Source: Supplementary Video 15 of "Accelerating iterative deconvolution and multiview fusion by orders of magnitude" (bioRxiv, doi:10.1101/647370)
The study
The authors develop and compare ways of deblurring (deconvolving) and combining microscope views, including Richardson-Lucy deconvolution with different back projectors and a neural network, and test them on several kinds of sample.

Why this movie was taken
It is a test on a live, three-fold stage C. elegans embryo (strain AQ2953, myo-3p::GCaMP3-SL2-tagRFP-T). The calcium sensor GCaMP3 is expressed in muscle and gets brighter when calcium rises; the signal is shown in greyscale. The embryo lies on a mirrored coverslip in a reflective dual-view light-sheet microscope (diSPIM), where the blur varies across the field and raw images contain out-of-focus epifluorescence. Four columns show the same embryo: raw input, traditional deconvolution ('Trad Decon'), Wiener-Butterworth deconvolution ('WB Decon') and neural network output ('Deep learning'). Top row: lateral view (XY); bottom row: axial view (ZY); the matching figure uses maximum intensity projections. One volume every 0.35 s; printed clock 0.00 to 53.55 s. Scale bar 5 µm.

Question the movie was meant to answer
What does the muscle GCaMP3 signal do over time, and how do the four versions of the same data compare in each view?

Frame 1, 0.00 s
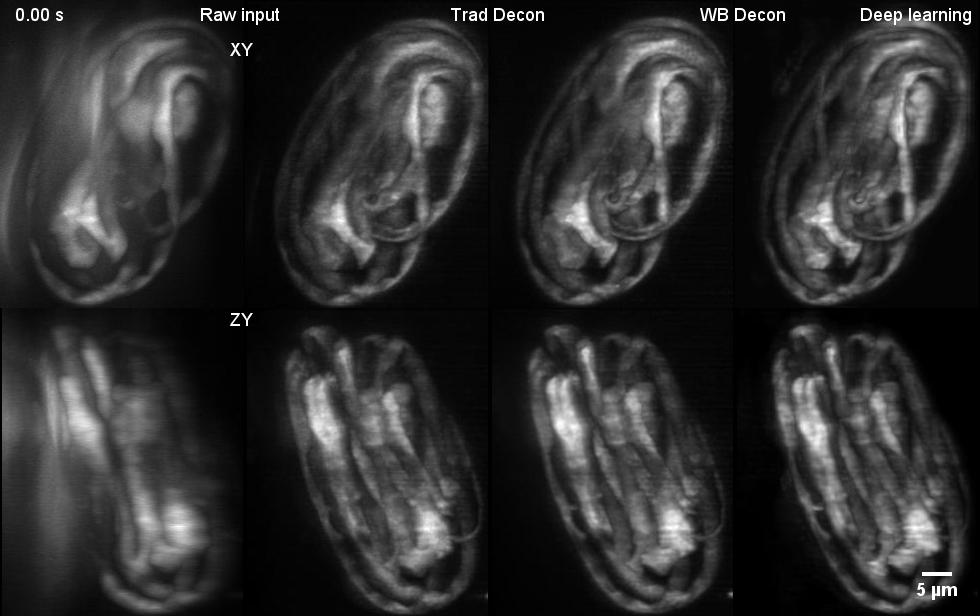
The embryo is a nearly finished worm, elongated to about three times the egg's length and folded back on itself inside the shell. Its body-wall muscle cells, where *myo-3* is mainly active, form four strips beneath the epidermis, running from head to tail. In these muscles, excitation opens voltage-gated calcium channels; the calcium that enters, plus calcium released from internal stores, drives actomyosin contraction. Activity on opposite sides bends or rolls the body. GCaMP3 reports that calcium, so the movie probes where and when muscles become active, at 0.35 s per volume, in an animal that known work shows twitches vigorously at this stage.

At the start, the signal is uneven: thin, dim muscle bands follow the folds around the egg's periphery, while broad bright patches lie near one end and along an inner fold toward the other. These patches may be muscles with raised calcium, but overlapping folds, shortened cells or uneven sensor expression could also brighten them; one frame cannot decide.

The raw haze hides many bands, especially in the axial view. All three restorations separate the strips there and agree on the main bright regions, so this pattern probably belongs to the embryo rather than to any one algorithm.

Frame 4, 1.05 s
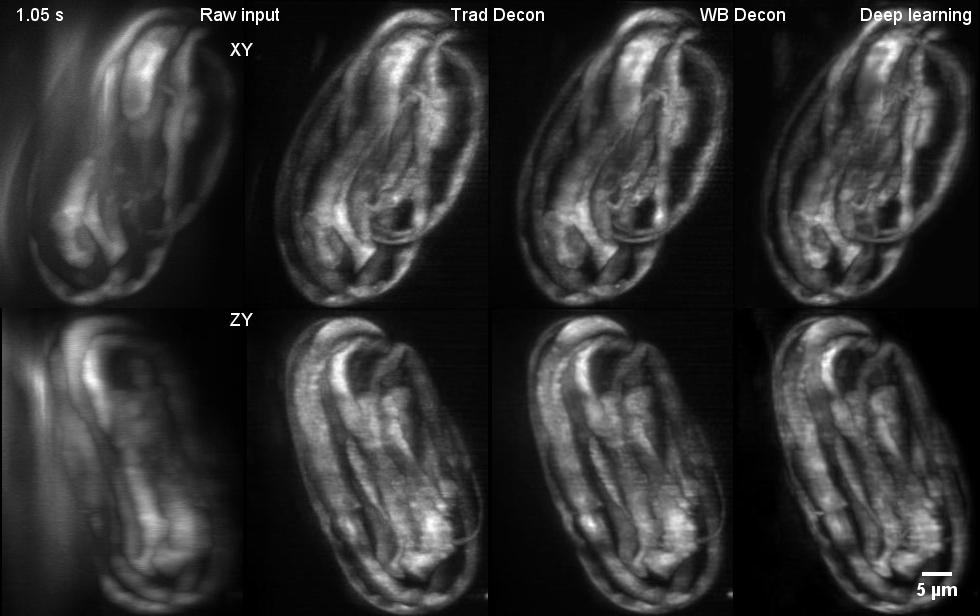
The embryo rolls one end of its folded body, and perhaps bends it too, within about a second, while the other end stays nearly in place, so the movement is regional rather than a whole-body contraction. In the axial view a bright cap of muscle appears by 0.35 s, and by 0.70 s straight, side-by-side strips have become nested arcs around a turn. Meanwhile the arch seen in the lateral view straightens into parallel strips, still moving by about half a micrometre per volume at 1.05 s. The curve leaves one view as it enters the other, which is what a roll about the long axis would do.

GCaMP3 is brightest along the inner, concave band of that turn. This fits muscles on one side activating and shortening while the opposite side stretches. Shortening also packs more sensor into each cell's length, and the turn has rotated in the view, so brightness alone does not prove a calcium rise. Meanwhile the strip that was brightest in this region dims and spreads, probably by relaxing, moving, or both.

The concave band shows even in the raw axial view, and all three restorations agree on it, making an algorithmic artefact unlikely. The patch at the quiet end dims somewhat but stays bright, suggesting sustained calcium or dense, overlapping muscle.

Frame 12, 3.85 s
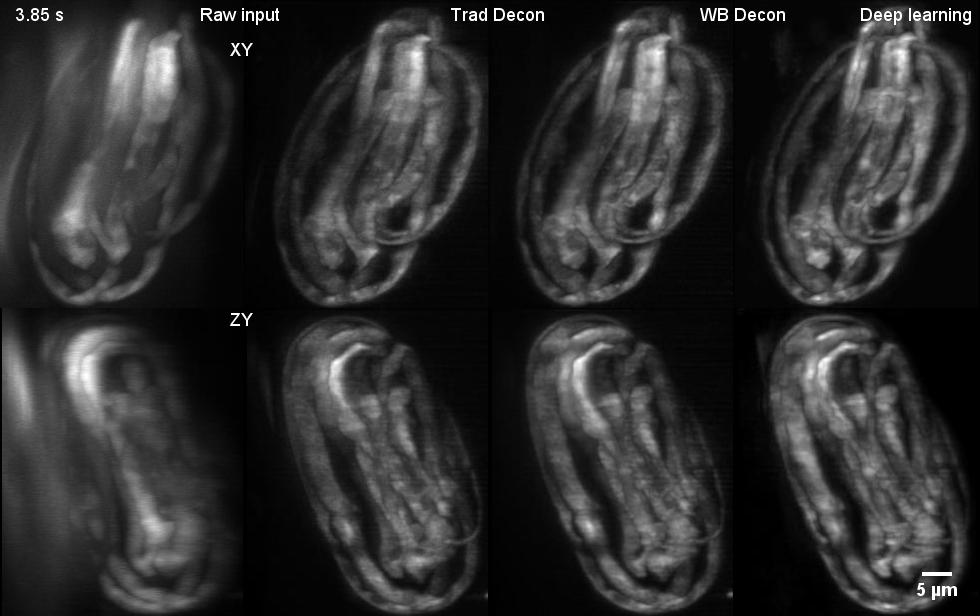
The embryo holds its bend for nearly three seconds while muscle activity probably shifts toward the turn. GCaMP3 stays high along the concave band, and the bright stretch lengthens from a short crescent into a continuous arc running into the adjoining fold. Neighbouring muscle cells may be joining the contraction, or more of the strip may be rolling into view. The main rearrangement comes early: between 1.40 and 2.10 s the broad outer cap gives way to narrow arcs, probably as this segment rolls, and later changes are slower.

At the opposite end, the large patch dims, steeply until about 1.4 s and more slowly afterwards, although the folds there move little. This weakens my earlier suggestion of dense overlap, and fits calcium being cleared as those muscles relax. They do not relax together: in the raw views a neighbouring streak stays bright to about 3.5 s, so some muscle there probably keeps raised calcium for longer. A short inner strip brightens and then dims by 3.50 s, a possible local transient.

The raw views support the bright turn and show the lasting streak best; the restorations resolve the individual strips.

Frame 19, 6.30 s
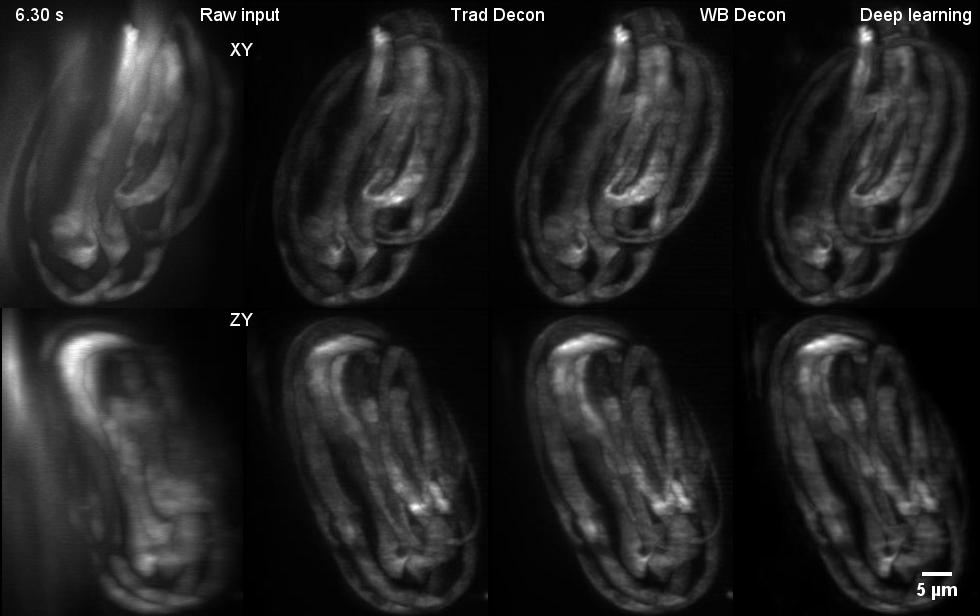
The embryo's muscle activity moves to new places, including the opposite side of the turn. GCaMP3 dims along the concave band by 4.90 s, then brightens along the outer, convex arc until it dominates at 6.30 s. The turn keeps its overall curve, so this could be antagonistic muscle activating as the inner muscle relaxes, perhaps with little room to straighten inside the shell. A small roll, bringing a different strip into view, could look similar.

A second muscle group, on an inner fold away from this turn, brightens from about 4.55 s, forms a sharp hook by 5.60 s and stays bright. The fold changes shape as it brightens, as expected if calcium is driving a local contraction, though bunching of sensor could contribute. A small crescent also brightens near the far end, where the earlier patch had faded.

The raw lateral view confirms the hook; its axial counterpart is hazy until restored. General dimming elsewhere may partly be display scaling.

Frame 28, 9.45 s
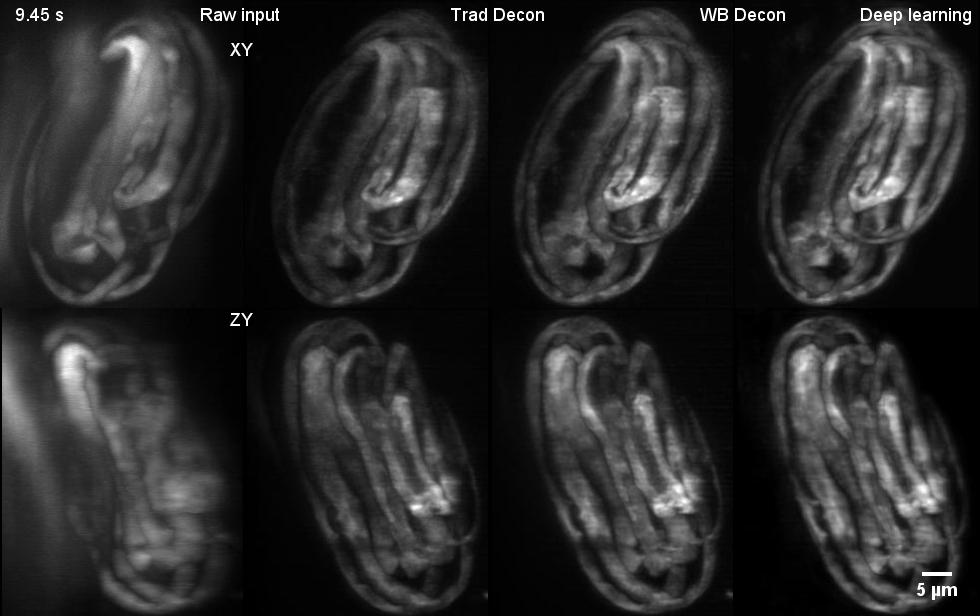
The embryo's muscle activity at the turn appears to return toward the concave side, while the inner fold passes activity from the hook to its neighbours. GCaMP3 falls along the convex arc from about 7.0 s as that arc shrinks to a blunt band, and the concave band stands out again as a separate curve by 8.4 s. The lateral view shows this end bending from a straight tip into a hook. Alternating antagonists would explain this, but such reshaping makes rolling a larger contributor to the convex brightening than I suggested earlier.

The inner hook peaks near 7.4 s, stays bright for about three seconds and is declining by 9.45 s, so its muscles probably hold raised calcium rather than twitching once. An arm leading from the hook toward the turn joins it from about 6.65 s, forming a V, peaks near 8.05 s and is fading by 9.1 s. As it fades, the strip leaving the other end of the hook brightens along its length from 8.4 s. Neighbouring muscle cells are probably being excited in turn. The crescent near the far end fades, consistent with relaxation.

The fairly uniform brightening elsewhere, strongest in the deep-learning output, may be display rescaling. The raw axial view still favours the convex side and blurs the concave band.

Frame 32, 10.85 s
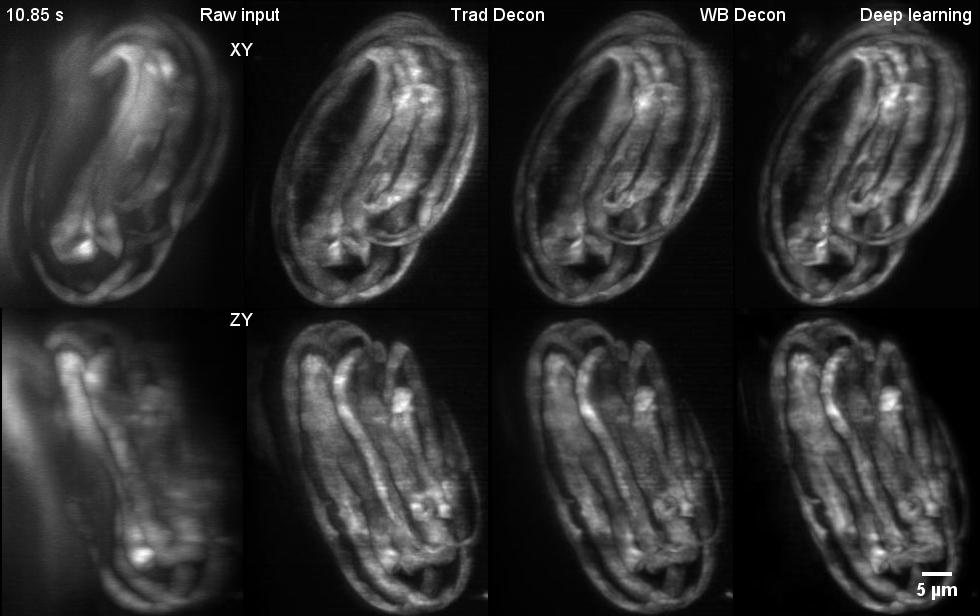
The embryo's muscle activity redistributes while its body hardly moves, so calcium change now explains the brightening better than rolling or bunching. On the inner fold, GCaMP3 falls steadily in the hook, which keeps its shape, and in most of the neighbouring strip. By 10.15 s that strip's signal has condensed into a compact spot at the end nearer the turn. Muscles at the hook are probably clearing calcium after several seconds of activity, while a few cells at the other end stay active or become more so.

At the turn, the concave band strengthens from 9.80 s and its bright stretch lengthens along the adjoining fold by 10.85 s, as the convex side dims. This supports a handover between opposing muscles, perhaps with cells recruited along the strip. The raw axial view now shows a separate concave lobe from 10.50 s.

A small focus near the far end also brightens by 10.15 s and persists, clearest in the raw views. The general brightening in traditional deconvolution is probably rescaling as the hook fades.

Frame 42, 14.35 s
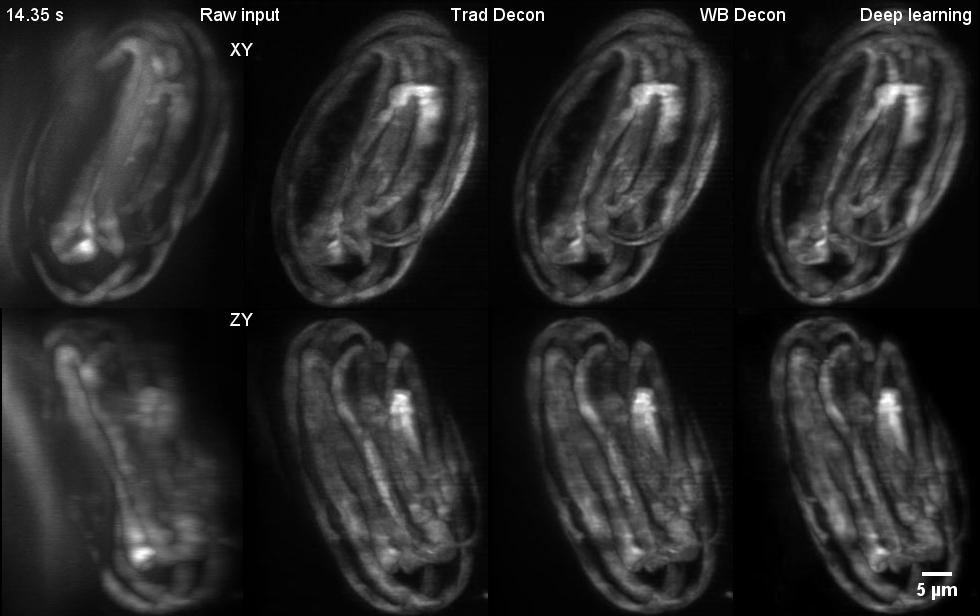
The embryo activates two separate muscle groups, one on the inner fold and one on its outer flank. The compact focus on the inner fold rises gradually from about 12 s, and by 14.35 s forms a bright bar in the lateral view with an arm running down the adjoining strip. The axial view shows the same spread away from the turn. Apart from a small jolt near 11 s the folds barely move, so neighbouring muscle cells are probably being recruited, by shared motor input or electrical coupling, rather than sensor bunching up.

On the flank, GCaMP3 rises from 11.2 s in two brief pulses, peaking at 11.9 and 13.3 s and falling between them. In the axial view this muscle appears as a bright strip that seems to continue the band from the concave turn, but it pulses in time with the lateral flank at the same level along the egg, so it is probably outer-wall muscle seen through the fold. Pulses lasting about a second contrast with the steady climb of the inner focus. The old hook fades further, while the far-end focus persists with some fluctuation.

The raw axial view shows the inner region only as a hazy patch and hardly shows the flank, whereas the raw lateral view confirms the flank and all three restorations resolve both.

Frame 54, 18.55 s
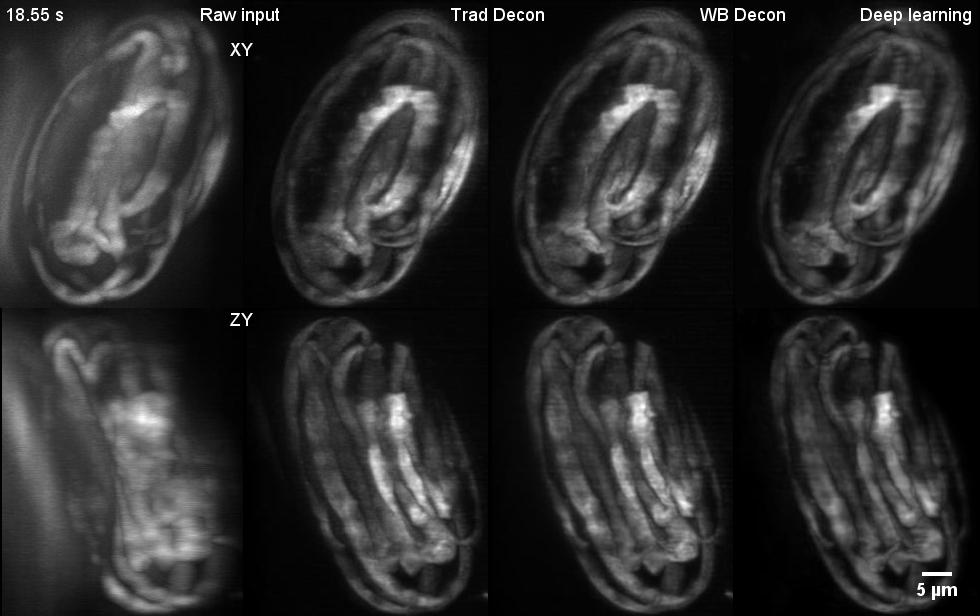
The embryo recruits muscle along much of its inner fold, while its outer flank keeps pulsing. From the compact region, the lateral bar extends around the bend into an arch, half-risen by about 15.4 s and strongest at 17–18.5 s. By 17.15–18.55 s the signal also runs down the original strip toward the far end, and the loop there, where the hook was active at about 5–9.5 s, starts to brighten again. This stepwise spread over seconds suggests successive recruitment of muscle cells, by motor input or coupling, rather than one synchronous twitch.

The flank brightens in further pulses, at about 15.05, 16.1 and 17.15 s, each on a higher base, so its calcium probably accumulates because the pulses arrive before it is fully cleared. The axial view shows this muscle as a discrete strip beside the inner fold, but its timing follows the lateral flank, so it is probably not part of the inner-fold spread.

The folds hold their course until late; the loop then reshapes modestly as it brightens, consistent with local contraction. Meanwhile the persistent far-end focus fades by 17.85 s, probably as its muscles relax, and the concave turn stays dim.

The raw axial view brightens broadly, partly perhaps through rescaling, but only the restorations separate the active strips; deep learning shows the flank strip more weakly.

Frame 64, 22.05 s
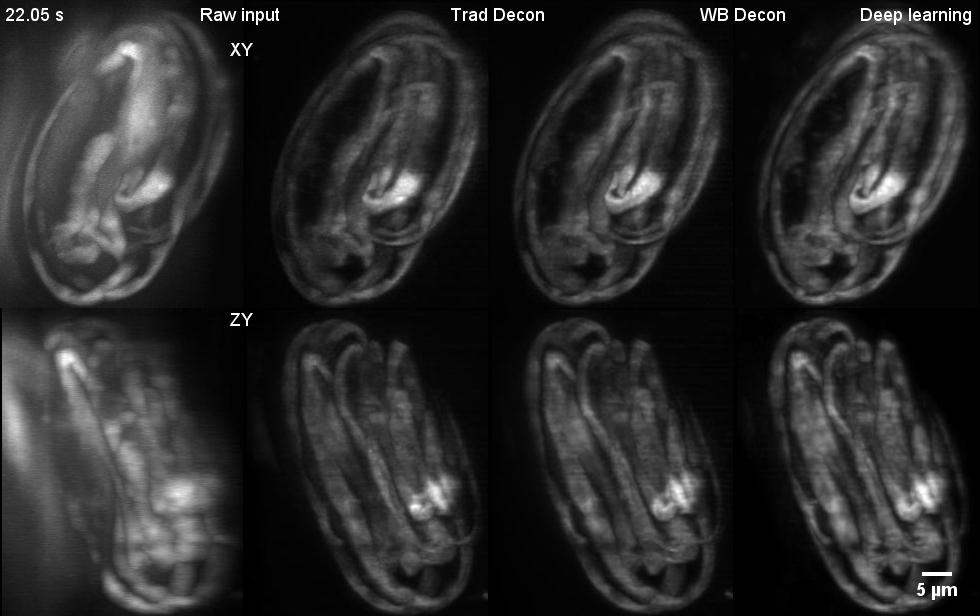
The embryo's widespread inner-fold activity collapses to one short muscle group at the inner loop near the far end, while muscle at the turn activates again. GCaMP3 falls across the arch and both active strips from 19.25 s, mostly by 21.0 s, and the flank fades with them. The loop meanwhile keeps brightening into a compact, sharply bent band, at the same site as the hook of about 5–9.5 s, so these cells can be re-excited. Calcium is probably being cleared from the earlier recruits while these cells stay driven. The loop's bend tightens only slightly, so bunched sensor could add to its signal but is unlikely to explain all of it.

At the turn, GCaMP3 in the narrow hooked strip rises from about 19.6 s to a peak at 20.3–21.0 s and a second at 22 s. The raw views show this strongly. In the restorations it looks weak beside the bright loop, but it rises by about half relative to the rest of the body, so it is probably a real activation. The folds near the turn also shift: a strip now runs continuously from the turn down the inner fold. Straightening or rolling could therefore contribute to this rise and to some of the arch's dimming.

All four versions agree on the loop, though the raw axial view shows only a patch.

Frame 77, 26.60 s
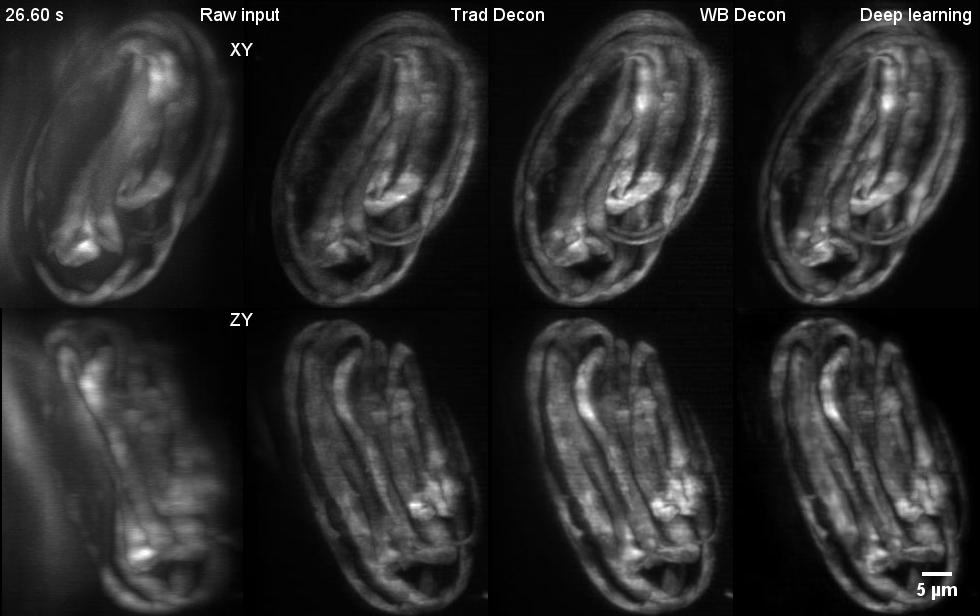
The embryo hands activity from the inner loop to muscles at the turn and far end, with little folding change. First, the loop recruits its neighbour: by 22.75 s GCaMP3 rises in the strip leading from the loop toward the turn, joining it in a V in the lateral view. The same V, with the loop first and the arm second, appeared at about 5–9 s, so these muscles probably share a repeatable order of activation. Both arms stay bright for about three seconds, then fade by 26.60 s, the newer arm most. Calcium probably stays raised during a sustained contraction and is then cleared.

As this group declines, the curved inner band at the turn activates, from a small spot at 24.15 s to a longer stretch by 26.60 s. The far-end focus, quiet since 17.85 s, brightens again from about 25.2–25.9 s, so those muscles can be re-excited. Their overlapping rise could reflect shared motor drive or independent activity.

Raw and restored views agree on both new sites, though traditional deconvolution shows them more weakly. Broader late brightening in the restorations is probably rescaling as the loop fades.

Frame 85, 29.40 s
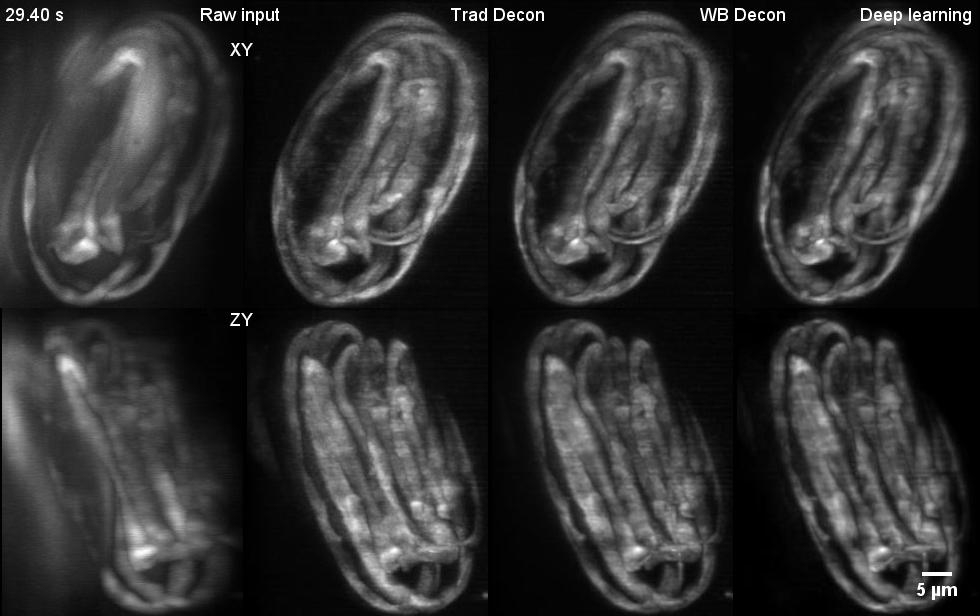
The embryo's two strongest muscle groups dim in sequence, and activity passes to new muscles near the turn. GCaMP3 falls first in the inner loop, mostly by 27.65 s, with little change in fold shape, so calcium clearance probably explains it. The curved inner band stays bright to 27.65 s and then drops steeply by 28.35 s. The turn slides by about half a micrometre during the same moment, so here relaxation and movement are hard to separate. A thin arc crossing beside the loop brightens around 27.65 s and dims within about a second, probably a brief local transient compared with the loop's sustained activity, although it too appears near that slide.

By 29.40 s, a different fold brightens at its tip by the turn and along its length in the axial view; the lateral view shows a hooked strip there. Its muscles are probably activating, supported by a distinct raw signal. A peripheral strip also brightens from 29.05 s, with a raw axial streak at the same level along the egg, while the far-end focus persists, so it is not tied to the inner band's rise and fall. The weaker, widespread brightening in traditional deconvolution may be rescaling.

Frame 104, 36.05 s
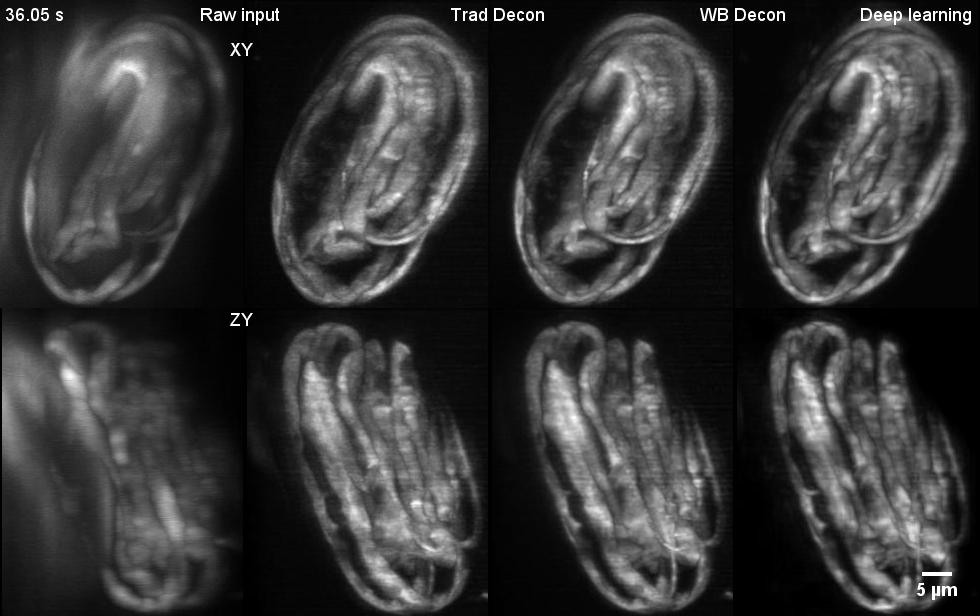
The embryo's far-end muscles relax while small muscle groups activate one after another along the fold leading from the turn. GCaMP3 in the far-end focus falls mostly by 31.50 s, and that region flattens into a wedge. Meanwhile a compact spot appears beside the turn at 30.45 s, becomes prominent by 32.90 s and is gone by 35.00 s. The raw axial view shows it and a second patch farther along as separate beads on one strip, with the second patch outlasting the first. Individual cells or short stretches of muscle are probably activating and clearing calcium on their own schedules.

The peripheral strip that lit at 29.05 s, seen in the raw axial view as a streak at the same level along the egg, fades by about 31.5 s and then fires again in brief bursts at 32.9, 34.65–35.0 and 36.05 s. Such repeated short bursts in one place suggest rhythmic or repeated excitation of the same cells.

As the spot fades, the hooked strip at the turn brightens again from about 34.3 s, and by 36.05 s its tip has thickened and curled while the broad adjoining strip brightens. Renewed contraction fits, although rolling could contribute because the inner folds also shift late. The raw views support these sites, but the general brightness swings are probably rescaling.

